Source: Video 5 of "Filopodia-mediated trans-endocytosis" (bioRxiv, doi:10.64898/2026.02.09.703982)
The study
The authors use live imaging and electron microscopy to examine filopodia, thin actin-rich protrusions, between neighbouring epithelial cells, mainly in confluent monolayers of MCF10DCIS.com cells, a human model of ductal carcinoma in situ of the breast.

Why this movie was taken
It follows PACSIN2, an F-BAR protein linked to curved membranes, together with actin in living cells. PACSIN2-GFP is green (transient expression, only some cells); Lifeact-RFP, which labels F-actin, is magenta. There are three parts, introduced by text cards. Parts A and C: all cells carry Lifeact-RFP and a subset also express PACSIN2-GFP. Part B: Lifeact-RFP cells are mixed with parental cells expressing PACSIN2-GFP without Lifeact-RFP, so each signal can be assigned to a cell. No drug treatment. Airyscan confocal, single z-plane. In the last frame, the left panel is the full field (bar 20 µm) and the right panel enlarges the boxed region (ROI, bar 2 µm); the clock there reads 23:35, apparently min:s. The frame interval is not stated for this movie.

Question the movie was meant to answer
Where is PACSIN2 relative to actin-rich protrusions at cell-cell borders, and does its distribution change over time?

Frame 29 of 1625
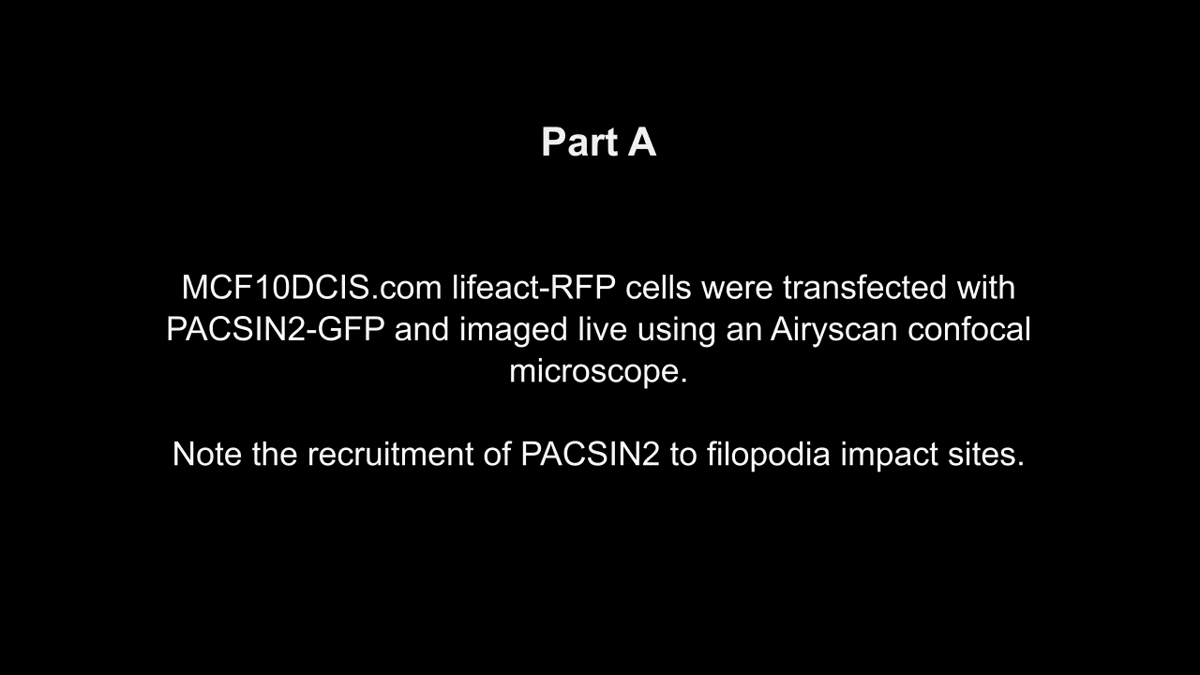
MCF10DCIS.com cells form an epithelial sheet in which neighbours are joined by cadherin-based junctions backed by cortical actin. At such borders, cells can also extend filopodia: thin membrane fingers stiffened by bundled actin that grow at the tip and are drawn back by retrograde flow. A filopodium that pushes into a neighbour should dent that cell's membrane, so one contact contains two opposed curvatures: a protrusion in the sender and a tubular invagination in the receiver.

PACSIN2 is suited to the receiving side. In other work, its F-BAR dimers bind and shape inward-curving membrane tubules, including caveolar necks, while its SH3 domain binds dynamin and N-WASP, linking curvature to scission and actin assembly. It also gathers at endothelial junctions under asymmetric pulling, so tension could attract it as well as shape.

The experiment asks whether PACSIN2 arrives at these contacts and how long it stays. In Part A every cell carries Lifeact-RFP, so where a PACSIN2-GFP cell meets its neighbour, actin alone will not always reveal who owns a protrusion.

No cells are visible yet, so their state is unknown; the card's "recruitment of PACSIN2 to filopodia impact sites" is the authors' claim, still to be tested against the images.

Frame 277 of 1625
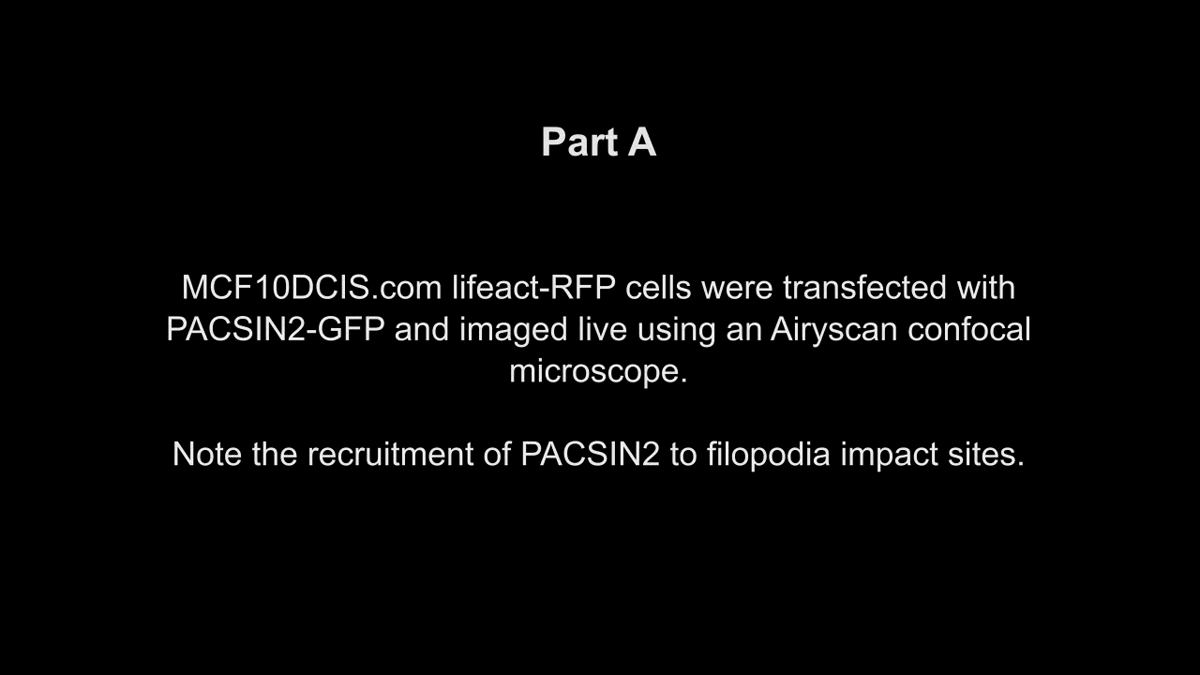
The cells are still out of view: the Part A card stays up throughout, so this interval shows nothing about the behaviour of PACSIN2 or actin, and no biological time can be counted from it.

When the monolayer appears, order of events will matter most. If an arriving filopodium recruits PACSIN2, a Lifeact-marked finger should touch the border first, and PACSIN2-GFP should then rise there above the cell's diffuse cytosolic pool. If PACSIN2 is present beforehand, the finger may instead be meeting an existing membrane invagination. Overexpressed F-BAR proteins can also form membrane tubules by themselves in other cells, so PACSIN2-rich tubules without an actin finger would point to that explanation. Folded or overlapping membrane at a border could also concentrate the signal without any specific recruitment.

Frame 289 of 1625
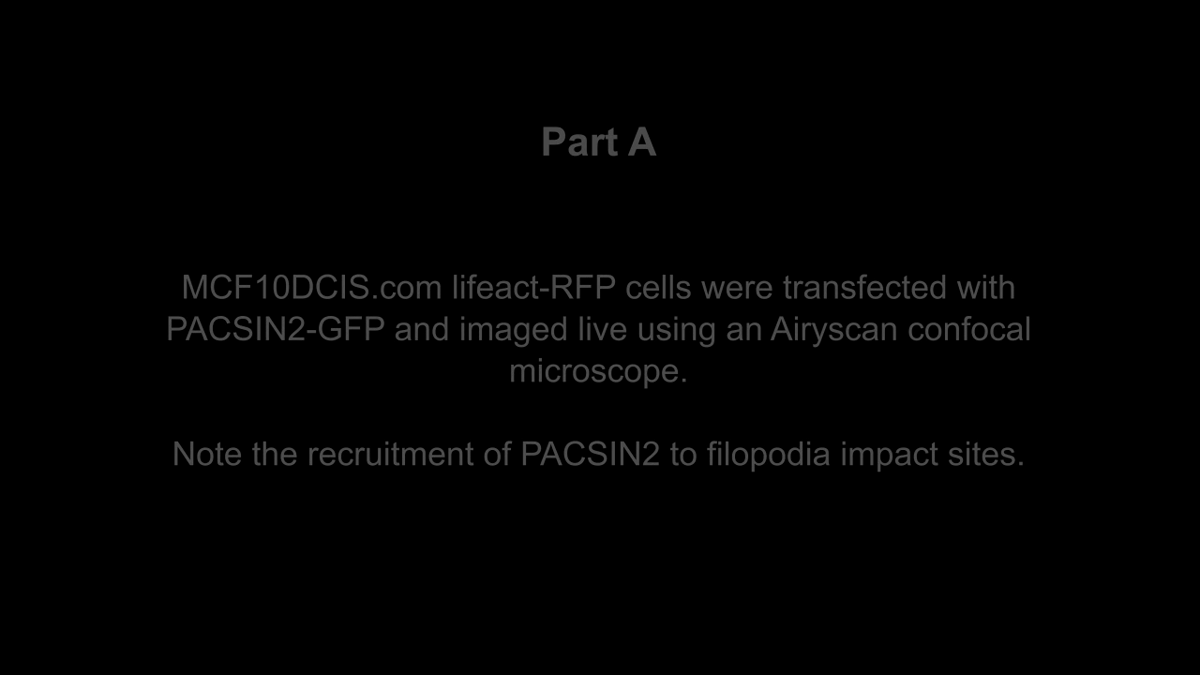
The MCF10DCIS.com cells have still not appeared: only the introductory card fades out, so neither PACSIN2 nor actin can be said to have done anything, and the question of whether an arriving filopodium recruits PACSIN2 stays open.

One limit should be kept in mind when the monolayer appears. PACSIN2-GFP reports only the transfected cells, and in those it adds to the endogenous, unlabelled protein. A contact without GFP signal in a non-expressing cell therefore says nothing about PACSIN2 there; the informative borders are those where an expressing cell meets a neighbour that lacks GFP, because any PACSIN2 accumulation can then be assigned to one side of the contact.

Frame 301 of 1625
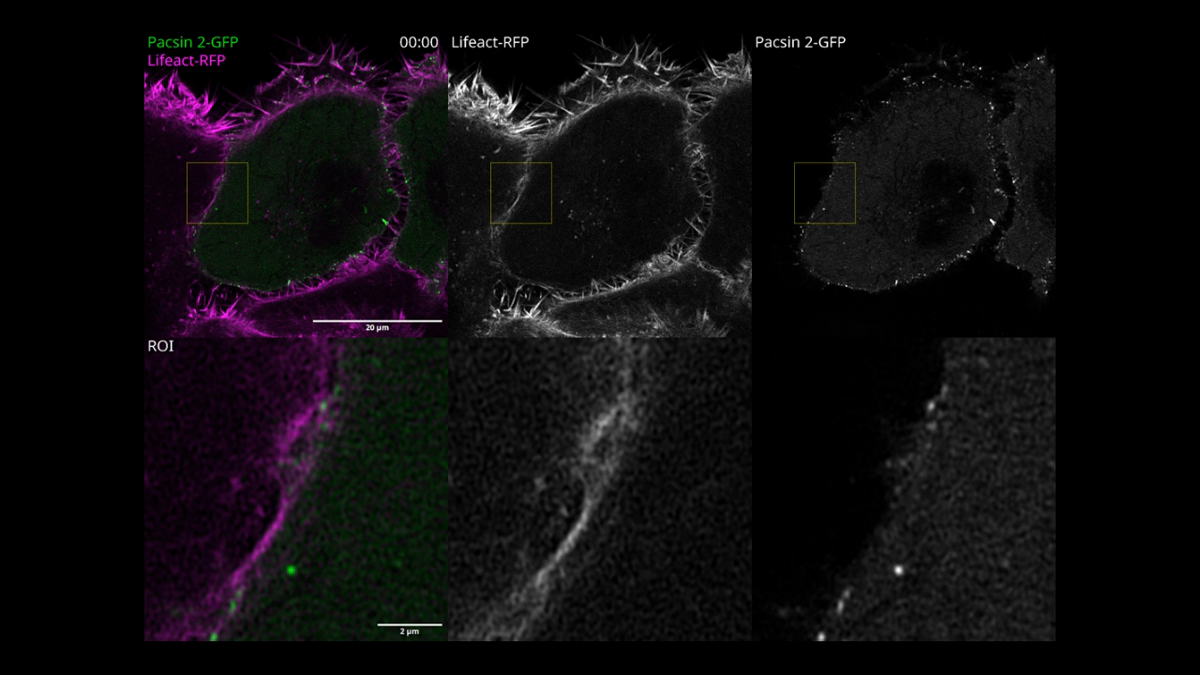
The MCF10DCIS.com cells come into view at 00:00, and the PACSIN2-expressing cell already holds two pools of the protein: a diffuse cytosolic one, largely excluded from the nucleus, and small puncta strung along its margin, probably PACSIN2 assembled on curved membrane. The sheet is less sealed than my first note implied: in this plane, actin-rich fingers span gaps between several neighbours, and others fan out from a free edge.

The enlarged border is an informative one, since the facing neighbour shows no detectable GFP. Actin runs along it as a cable-like band rather than a clear finger, while PACSIN2 puncta sit at the expressing cell's edge, with one about a micrometre inside that could be a vesicle or an invagination cut in cross-section. A short PACSIN2 rod near the other expressing cell looks like a tubule.

Some PACSIN2 thus precedes any visible impact here, and puncta near the free edge suggest neighbour contact is not always required. One time point cannot show recruitment.

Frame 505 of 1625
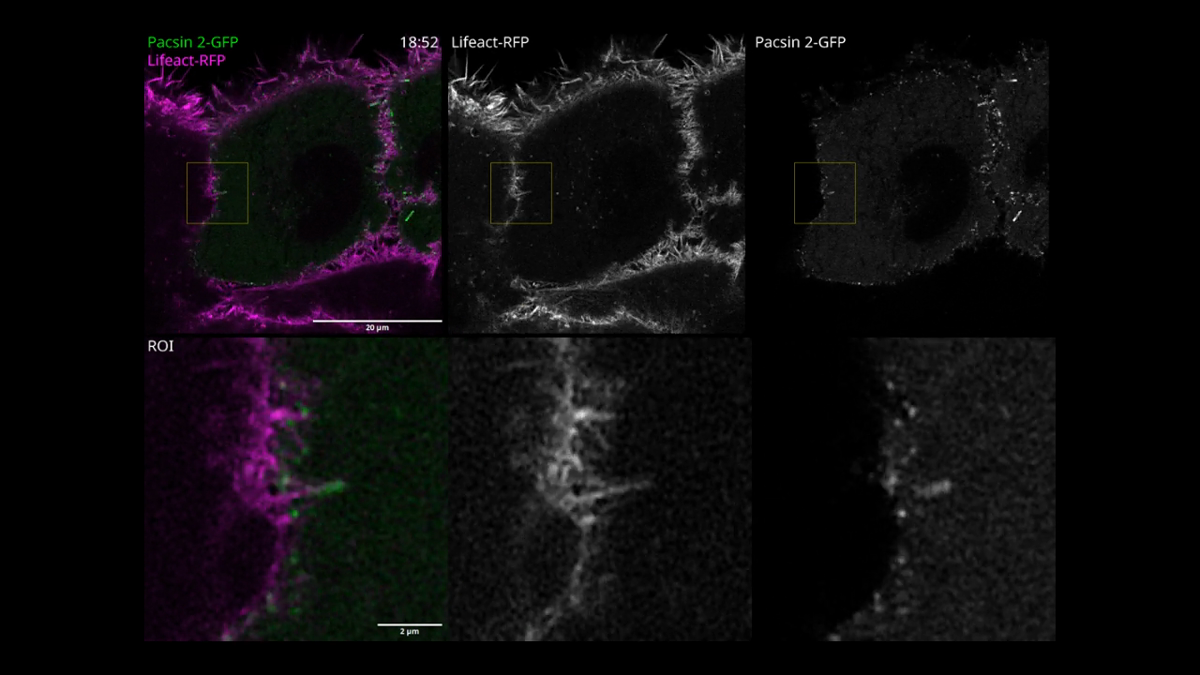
The quiet border has become a site where the GFP-negative neighbour apparently pushes filopodia into the PACSIN2-expressing cell. Its cable-like actin loosens into loops by 01:34, and from 03:55 actin fingers cross into the expressing cell, some carrying PACSIN2 rods. At 09:26 one bundle runs from the neighbour's side across the border, with bright PACSIN2 lining only its invading part. This fits a membrane sleeve in the receiver, bent around the finger and coated by the F-BAR protein, though Lifeact in both cells leaves ownership unproven.

The order of events shows next. At 11:47 two fingers have crossed with only a PACSIN2 punctum on each; by 12:34 probably the same fingers reach deeper and carry rods, and the longer coat grows from about 1.9 to 2.6 µm by 13:22. Actin thus seems to enter before the coat. At 14:09 the rod is still bright over a weak trace of Lifeact, and by 14:56 it is gone. Coats on bright fingers at 10:13 likewise remain, dimmer, at 11:00 when little Lifeact is left, so the sleeve may briefly outlast its core.

Actin alone is insufficient: a dense fan at 14:56 gathers puncta but no rod. New fingers carry rods at 17:17 and 18:52. The gap facing the other expressing cell has narrowed and filled with actin fingers and PACSIN2.

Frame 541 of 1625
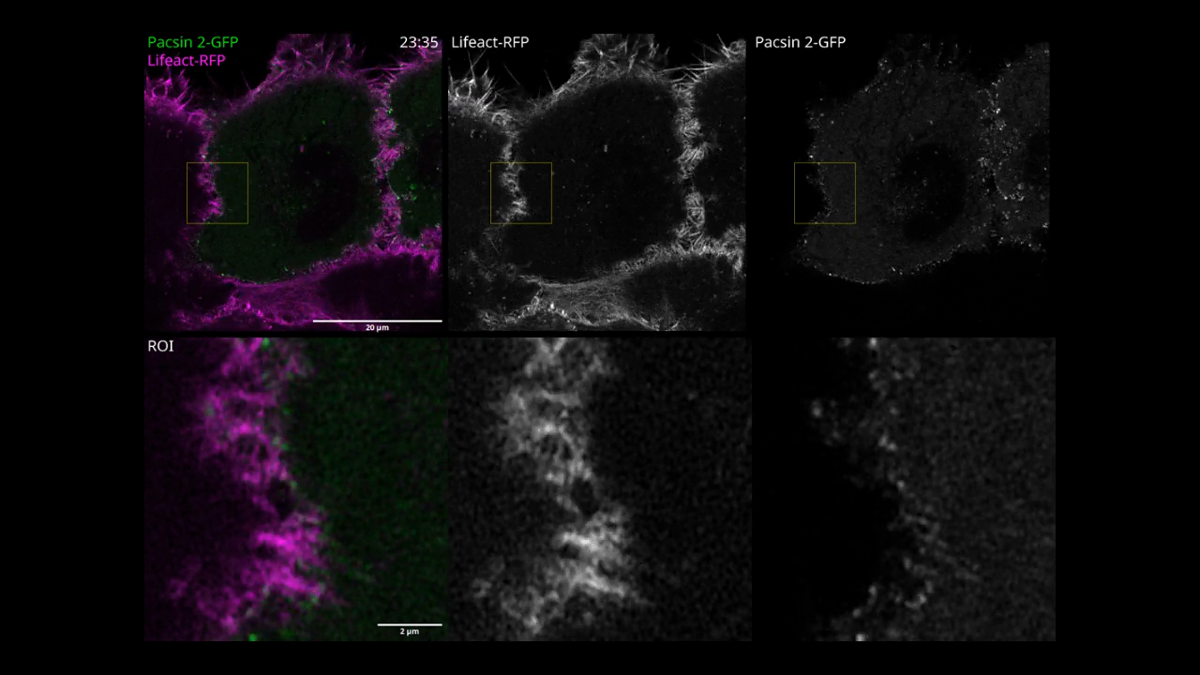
The PACSIN2 coat comes and goes with the actin finger. By 19:39, 47 seconds after the last rod, both the rod and the long finger it covered have gone from this plane, and no PACSIN2 tubule is left standing. That argues against a stable overexpression-induced tubule here. The receiver's membrane probably relaxes as the finger withdraws, although scission or a move out of focus would look similar.

New short rods appear higher on the border at 20:26 and are reduced to puncta by 21:13. From 22:48 a dense actin fan bulges into the expressing cell. PACSIN2 collects as puncta along its front and, by 23:35, as faint thin streaks reaching inward, so a large actin mass does not guarantee a strong coat.

The border is now wavy, with some PACSIN2 puncta lying within the actin on the neighbour's side. The expressing cell probably interdigitates too, which makes one-way invasion too simple. The border between the two expressing cells has closed further into a continuous actin-rich band.

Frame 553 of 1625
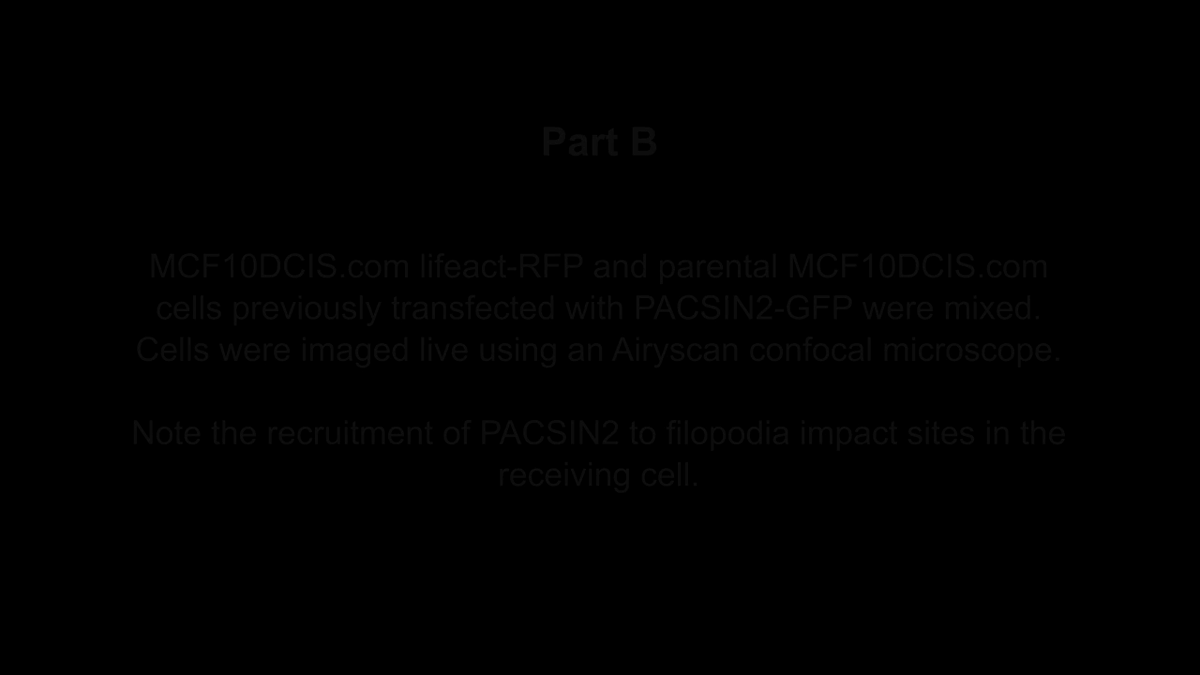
The cells of Part A leave view with the ownership of their fingers unresolved, and no new cells have appeared. The Part B card shows no biology, and its "recruitment of PACSIN2 to filopodia impact sites in the receiving cell" is again the authors' claim.

The mixed culture targets the ambiguity in Part A. Where a Lifeact-RFP cell meets a parental PACSIN2-GFP cell, labelled actin must belong to the first and labelled PACSIN2 to the second. If the receiver coats its own invagination, a Lifeact finger should enter the GFP cell and PACSIN2 should line it there. PACSIN2 rods reaching out into the Lifeact cell would instead suggest that the expressing cell's own protrusions carry the protein.

The design has blind spots: the GFP cell's filopodia lack an actin label, so a PACSIN2 rod without Lifeact is not necessarily actin-free, and PACSIN2 in the sender stays unseen.

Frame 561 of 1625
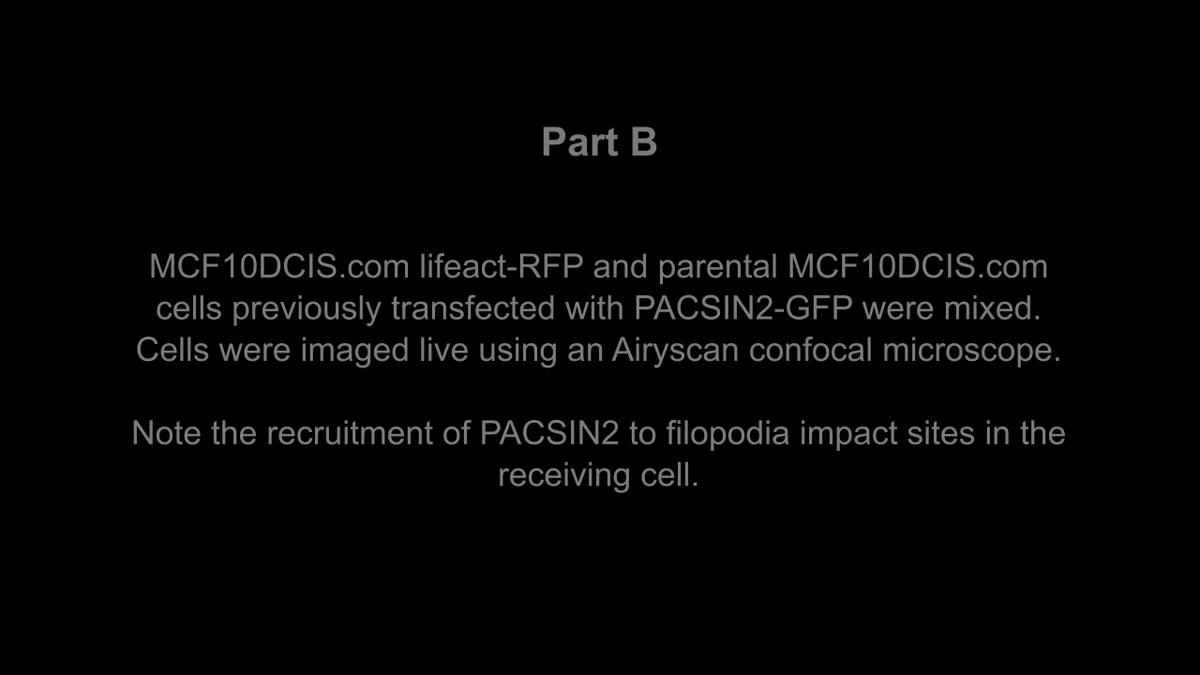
The cells of the mixed culture are not yet in view: only the Part B card brightens, so nothing has been learned about PACSIN2 or actin, and the ownership question from Part A stands.

One point will sharpen the reading when they appear. A filopodium and the membrane sleeve around it are separated by only tens of nanometres, below Airyscan resolution, so Lifeact from the sender and PACSIN2-GFP from the receiver should overlap in the image even though they sit in different cells. Overlap at a mixed border would therefore not mean that PACSIN2 binds the labelled actin. The more telling evidence will be whether PACSIN2 appears only along the stretch of finger lying inside the GFP cell, and whether it fades when that finger withdraws, as the rod in Part A seemed to do.

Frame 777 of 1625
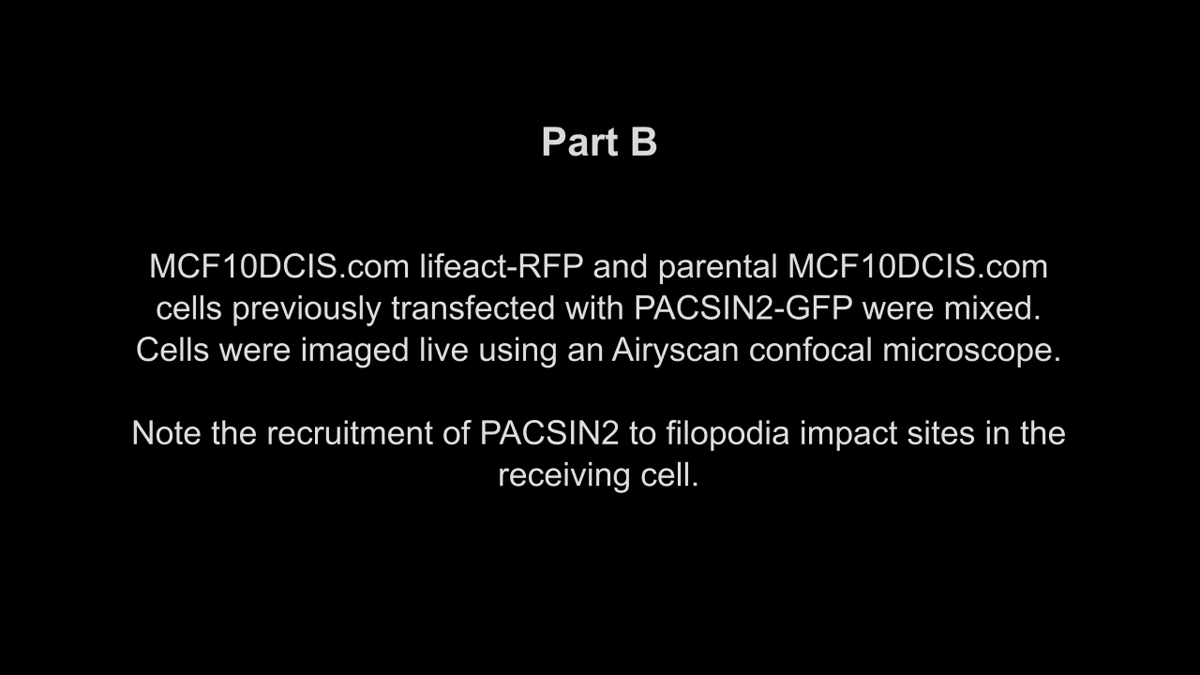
The mixed MCF10DCIS.com cells are still out of view. Only the Part B card is shown, now just starting to dim, so neither PACSIN2 nor actin can be said to have changed, and whether the receiving cell coats its own invagination remains untested.

The culture itself adds one caution. Because PACSIN2-GFP is expressed transiently, some parental cells probably carry neither label and will look like empty space. A Lifeact finger that seems to reach into a gap may therefore be pressing into an unlabelled cell, and a PACSIN2 rod at a border without visible actin could be lining a finger sent by such a neighbour. Only borders where a Lifeact cell directly abuts a PACSIN2-GFP cell can settle who sends and who receives.

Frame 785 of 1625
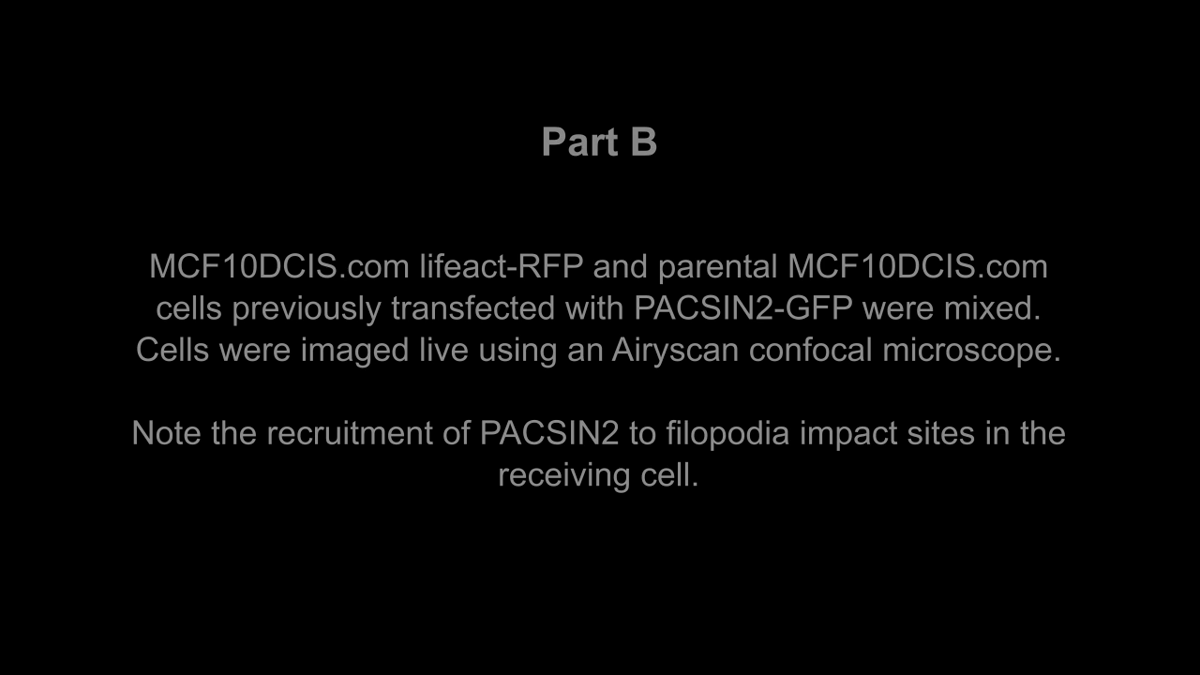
The mixed MCF10DCIS.com cells have still not come into view; only the Part B card fades, so PACSIN2 and actin have shown nothing new and the ownership question from Part A remains open.

When a Lifeact cell meets a PACSIN2-GFP cell, the fate of the coat as the finger leaves could separate mechanisms that Part A could not. If PACSIN2 simply follows curvature, its signal should shorten along with the retracting Lifeact finger. If the receiver pinches the invagination off, as the known link between PACSIN2 and dynamin would allow, a PACSIN2 punctum might instead move inward, possibly carrying a fragment of Lifeact from the sender. Labelled actin enclosed within the GFP cell would be strong evidence for such a transfer here, because that cell makes no Lifeact of its own, although a finger crossing the single imaged plane could mimic it.

